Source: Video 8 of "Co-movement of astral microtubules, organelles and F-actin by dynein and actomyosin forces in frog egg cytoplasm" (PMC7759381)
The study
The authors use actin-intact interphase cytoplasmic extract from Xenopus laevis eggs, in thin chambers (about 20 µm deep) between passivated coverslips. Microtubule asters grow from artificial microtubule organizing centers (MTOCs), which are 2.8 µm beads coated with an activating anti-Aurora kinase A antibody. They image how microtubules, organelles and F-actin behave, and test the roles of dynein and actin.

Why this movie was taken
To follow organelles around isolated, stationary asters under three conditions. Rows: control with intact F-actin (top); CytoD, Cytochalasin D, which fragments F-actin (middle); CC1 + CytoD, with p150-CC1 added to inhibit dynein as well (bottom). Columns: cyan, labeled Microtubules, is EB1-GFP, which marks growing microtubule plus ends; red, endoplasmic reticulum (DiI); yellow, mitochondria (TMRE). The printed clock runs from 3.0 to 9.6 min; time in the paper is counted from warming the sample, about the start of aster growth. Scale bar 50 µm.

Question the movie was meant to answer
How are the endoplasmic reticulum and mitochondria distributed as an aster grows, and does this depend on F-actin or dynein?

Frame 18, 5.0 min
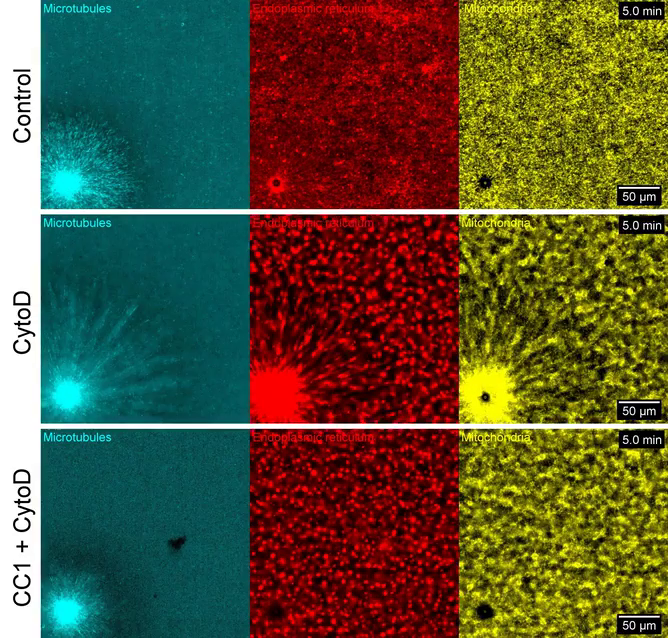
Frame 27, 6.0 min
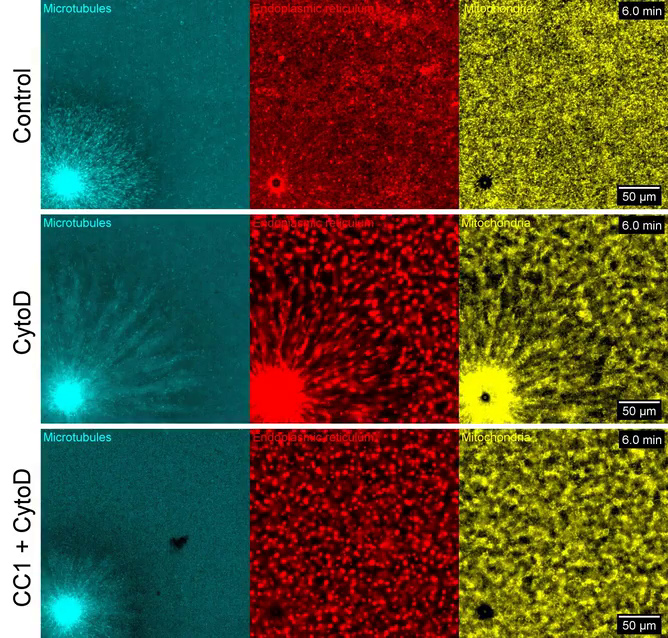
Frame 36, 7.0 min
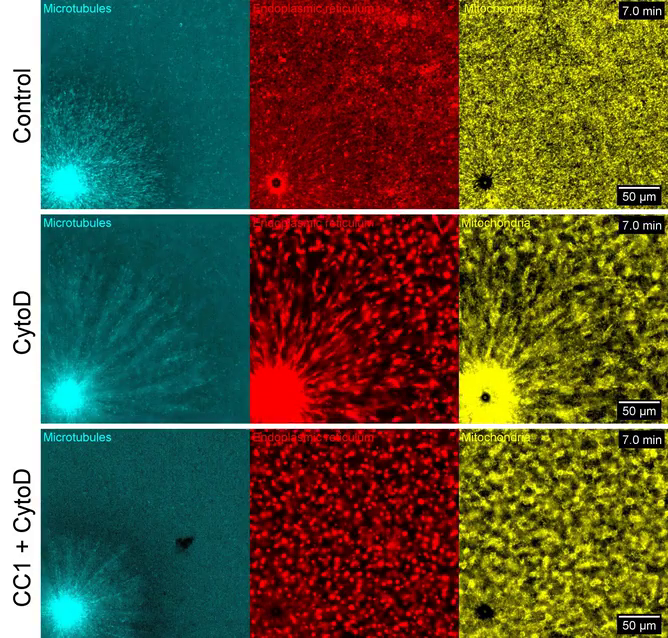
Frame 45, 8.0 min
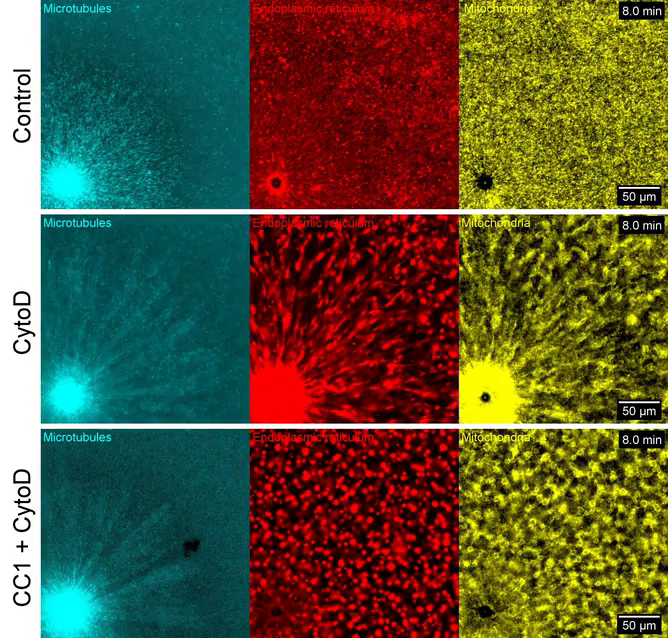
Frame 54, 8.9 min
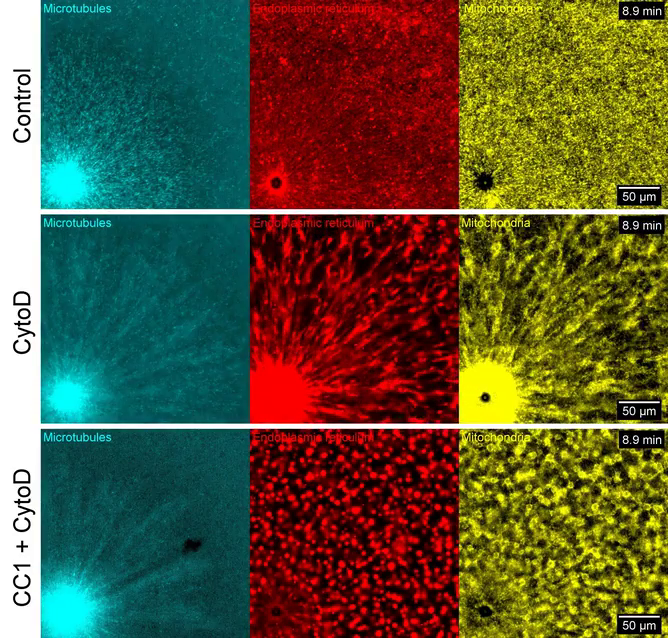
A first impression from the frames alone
Mitochondria form shells around ER clumps, giving core-shell aggregates when actin and dynein are both disabled. Seen: many mitochondrial signals are small rings with dark centres, clearest at 8.0-9.6 min. The ER channel shows compact round clumps of similar size and spacing, and my notes place both organelles in the same aggregates. Inference: mitochondria may adhere to or wet the surface of condensed ER, through contact sites or plain adhesion. The background does not mention such an architecture. Poor dye or light penetration into dense clumps could also produce rings.

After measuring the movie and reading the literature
Some ER clumps wear rings of mitochondria
In frog egg extract with broken-up actin, the endoplasmic reticulum gathers into clumps about 7 µm wide, and about one in seven clumps in one field shows mitochondria as a ring around it, with or without the motor dynein blocked; whether most clumps are truly hollow is untested.

When its actin is broken up, frog egg cytoplasm loses its smooth texture: the endoplasmic reticulum condenses into clumps, and mitochondria gather with it. The question is whether mitochondria sit around the clumps or through them.

The decisive tests, optical sections, a second mitochondrial dye and electron microscopy, cannot be run here, and one test goes against the claim. If clumps were wide, evenly filled patches of granular mitochondria, chance texture would give ring-like centres in 18-20% of them, as many as are seen. That model fits the intensities worse than narrower filled patches, which predict only 4-7%, so it is disfavoured but not excluded.

What is seen: in the CC1 + CytoD field at frames 45-60, 133 of 864 clump-frames have a mitochondrial dip centred on an ER clump, 107 with a nearly closed rim. If mitochondria simply followed ER, about 1% would. Among the sharpest clumps about a quarter are ringed. Merged crops show granular rings holding an ER spot, with mitochondria denser at the rim than at the centre or outside. Of 116 clumps followed, 12 were ringed in at least three of five frames, against 3 expected, though frozen texture would also persist.

Several results narrow the first reader's claim. Most clumps show no ring, and the average mitochondrial profile is flat-topped. Before frame 36 rings are rare. Much of the rise coincides with an abrupt change between frames 43 and 46 and affects clumps of equal size, so visibility depends partly on the imaged plane. Blocking dynein is not required: CytoD alone shows 26 of 301, reaching 9 of 56. The control shows none above its null. Video 11, the only other movie with both organelles, gives 97 of 579, above simple nulls but below the flat-top one: not a clear repeat.

Bleed-through cannot empty a ring's centre. Core mitochondria that are dark to TMRE could give the same picture. Adhesion or wetting, and actin loss as the cause of the layering, are inferences from one field per condition.

The paper prints these rings in Figure 6C without remark and says organelles physically associate with coarsened ER. Human oocytes normally contain smooth-ER aggregates surrounded by mitochondria (PMC4255960). What remains is that arrangement in actin-fragmented frog extract: a modest new case of a known kind, worth one z-stack.

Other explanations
(a) Clumps filled evenly with granular mitochondria, some looking ringed by chance: matches the ring count if the patch is wide and flat (18-20%), but fits intensities worse, and narrower patches that fit better give only 4-7%. 0.2.
(b) Core mitochondria present but dark (TMRE depolarised, quenched or poorly loaded): gives the same image; pre-incubation with TMRE for 45 min argues mildly against poor loading only. 0.15.
(c) Defocus or chromatic ring: plane clearly matters (frame 43-46 jump), but rings are granular, already in 20% of sharp clumps at frame 42 before the jump, and beside unringed clumps. 0.08.
(d) Bleed-through: Video 8 is captioned DiI + TMRE, overlapping dyes (Methods allow DiI or DiD); it would fill ring centres, not empty them. <0.02. Misregistration, compression or saturation: <0.02.
(e) Modifier, not exclusive: the core is a lipid- or actin-rich body that ER also coats; DiI marks lipid generally, and CytoD leaves actin aggregates. Video 3 is too coarse to tell. 0.15.

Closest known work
PMC7759381 (source, opened): prints the image, reports association and coarsening; not the ring arrangement.
PMC4255960 (nearest, opened): human MII oocytes by EM contain smooth-ER tubule aggregates 1-5 µm across 'surrounded by mitochondria' (M-SER aggregates). Same: ER core, mitochondrial coat, similar size, egg cytoplasm. Differs: intact human oocyte, present without drugs, fixed. Left as new: the arrangement in frog extract with fragmented actin, followed live.
PMC13640693 (opened by passages): frog cycling extract with CytoD or LatB; acidic vesicle aggregation and actin aggregates, no mitochondrial shells in the passages seen.
PMC11095938 (abstract opening only): FMNL2 and actin in ER and mitochondria distribution in mouse oocytes.

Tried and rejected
Ring test vs random points: random points score 14-23% because gaps have bright rims; unsuitable null. Free ring detector in the mitochondrial channel: no excess over phase-randomised images. Linear solid null alone: too easy to beat, so monotonic and flat-top nulls added; the widest flat-top null is not beaten. Rings only because clumps grow: no size dependence within an epoch. Dynein inhibition required: rejected. Jump at frames 43-46 creates the rings: only partly (frame 42). Actin core in Video 3: not resolvable. Repeat in Video 11: not clear.

